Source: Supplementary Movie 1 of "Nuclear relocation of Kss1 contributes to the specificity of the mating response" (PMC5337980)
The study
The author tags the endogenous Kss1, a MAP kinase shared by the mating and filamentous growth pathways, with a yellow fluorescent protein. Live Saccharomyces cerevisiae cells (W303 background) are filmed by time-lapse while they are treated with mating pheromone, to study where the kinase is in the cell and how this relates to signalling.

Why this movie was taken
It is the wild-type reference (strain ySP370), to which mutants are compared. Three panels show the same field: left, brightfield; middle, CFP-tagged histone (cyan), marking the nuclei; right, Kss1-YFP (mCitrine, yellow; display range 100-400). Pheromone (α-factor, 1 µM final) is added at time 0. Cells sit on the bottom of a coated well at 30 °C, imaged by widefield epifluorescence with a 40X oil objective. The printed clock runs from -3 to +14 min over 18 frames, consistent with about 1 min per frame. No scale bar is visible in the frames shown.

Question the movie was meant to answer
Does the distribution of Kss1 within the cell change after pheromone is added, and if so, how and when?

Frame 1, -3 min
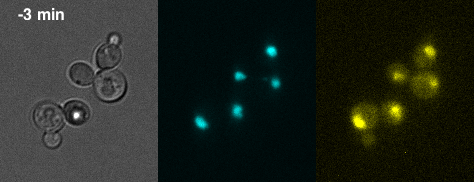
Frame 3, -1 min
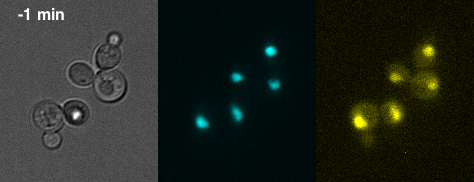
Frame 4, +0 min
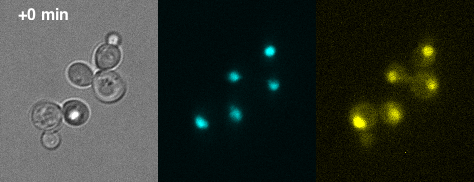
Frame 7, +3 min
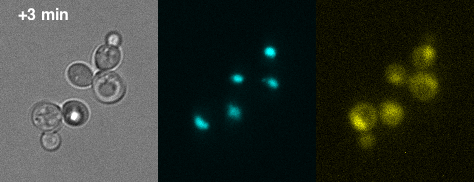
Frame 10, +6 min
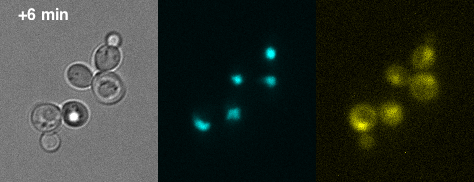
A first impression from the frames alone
Mothers already growing buds lose nuclear Kss1 on the same schedule as unbudded-looking cells. Frames: between +1 and +3 min the nuclear Kss1 peak falls in both budded mothers and in the three cells without visible buds, with no obvious lag of a minute or more. The larger bud of the lower mother appears somewhat bigger at the end than at the start, so this mother is probably past Start and still budding. Established: Cdk1 restrains Ste5 membrane recruitment and pheromone signalling around Start, so these cells would be expected to respond weakly. Inference: either Kss1 release needs only a small amount of pathway activity, or the mothers have escaped the block, or release partly bypasses the Cdk1-sensitive step.

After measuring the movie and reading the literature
Budded yeast cells also release Kss1
In this movie both yeast cells that are already growing buds move part of their Kss1 kinase out of the nucleus within about three minutes of pheromone, as their three neighbours do, which fits earlier work showing an early pheromone signal at nearly every cell-cycle stage.

What cannot be settled comes first. The claim that budded and unbudded cells share one schedule needs staged, unclipped wild-type cells. This movie has two budded mothers, one of them clipped, with no stage marker and one frame a minute, and the paper offers no second wild-type movie of this kind.

What is seen is simple. After pheromone, Kss1 leaves the nucleus in 5 of 5 cells, including 2 of 2 budded mothers. The nuclear excess falls by 45% in the upper mother, at least 36% in the lower one, and 44-63% in the other three, nearly all by +3 min. Normalising to histone leaves this intact, and none of four ste5-delta nuclei shows a lasting fall.

The two mothers are the last of the five, with half-falls at 1.7 and 2.1 min against 0.8, 1.3 and 1.5. I do not hold this as a finding. The rank test gives p = 0.10, ranges overlap, and deliberately clipping the nuclei delays their apparent half-fall by up to 0.57 min, so the lower mother's lateness may be largely clipping. The earliest cell, in turn, loses histone signal at the same time.

Mutant movies are divided. In Movie 9 the one tiny-budded cell is clearly slow. In Movie 5 two budded cells are low but not separable from their neighbours, some of which are equally slow. In Movie 4 the two budded cells, which go on to divide their nuclei, release earliest. Over all four movies there is no budded delay (p = 0.39). All five budded mutant cells have released some Kss1 by +6 to +9 min.

The comparison group is also uncertain: the middle and right cells look like a mother and daughter just after nuclear division, so they are not plainly G1.

The first reader expected weak responses in budded cells. The nearest paper opened, from the same laboratory, largely answers that: with an activity sensor and stage markers, G1, G2 and M cells respond, S-phase cells are refractory, and almost all classes show an early response. The source shows these same cells in Fig. 1b and ties exit to kinase activity in single cells, without staging; Figs 2-4 and Supplementary Figs 1 and 4 add none. A bypass of Ste5 is unlikely, since release needs Ste5.

I infer, without a test of cause here, that early pheromone signalling reaches these budded mothers and releases Kss1. What is left as new is small: native Kss1 doing so in two visibly budded wild-type cells.

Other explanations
(1) The mothers are past the block (G2/M) and signal normally: about 45%; a special case of the best explanation, not exclusive. For: lower bud already medium-sized; G2/M cells respond. Against: upper bud small, though out of focus.
(2) Release needs little kinase activity: about 15%. Against: graded relation of exit to activity and slower, smaller exit in fus3-delta. Not tested by dose here.
(3) Release bypasses the Cdk-sensitive step at Ste5: under 5%. Against: no release in ste5-delta, although that does not test Cdk-resistant Ste5.
(4) The apparent lateness of the mothers is chance or artefact: about 65%. For: clipping delays half-fall by up to 0.57 min; p = 0.10 within the movie; stratified p = 0.39 over all four movies. Against: the nearly unclipped upper mother is also late (0.32 of its fall left at +2 min).
(5) The fall itself is bleaching or defocus: under 3%. Against: step after addition, survives CFP normalisation, absent in ste5-delta.

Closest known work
Nearest: PMC4521377 (Durandau 2015, same laboratory; opened). Same: 1 uM alpha-factor, early response in almost all stage classes, G2/M slower than G1, S phase refractory or transient. Different: an artificial Fus3/Kss1 activity sensor with Whi5/Yox1 markers, not Kss1 itself. Left as new: only that native Kss1 is released in 2 visibly budded wild-type cells, which follows from that paper plus the source.
PMC5337980 (source; opened): Kss1 exit, its need for Fus3 or Kss1 activity; unstaged.
PMC5916086 (opened by passages): cell-cycle stage as a source of variability; no Kss1 location.
PMC3252264 (opened by passages): pheromone output in unbudded cells; no Kss1 location.
The primary Cdk1-Ste5 paper was not found; known here only as cited in PMC4521377.

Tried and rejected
Bleaching, focus, mask size: do not explain the fall. Clipping: may explain much of the lower mother's lag. A budded-cell delay as a general rule: rejected as unsupported; pooled p = 0.62 (5 v 14 cells); stratified one-sided p: M1 0.10, M9 0.25, M5 0.32, M4 1.0, all four 0.39. Leaving out M4 gives 0.046, but that choice was made after seeing the data and is not used. Contrary cells: several without small buds are as slow as the budded ones (mean loss at +2/+3: M5 cell 6 -0.19, cell 4 0.17, cell 2 0.19; M4 cell 5 0.20). M4 cell 4 had lost only 0.07 at +2. Noise of the automatic measure: ste5-delta changes from -14% to +23%, the +23% recovering. Treating all three unbudded-looking cells as G1: rejected for middle and right, with the intermittent YFP link noted. Literature searches for staged Kss1 location found nothing.

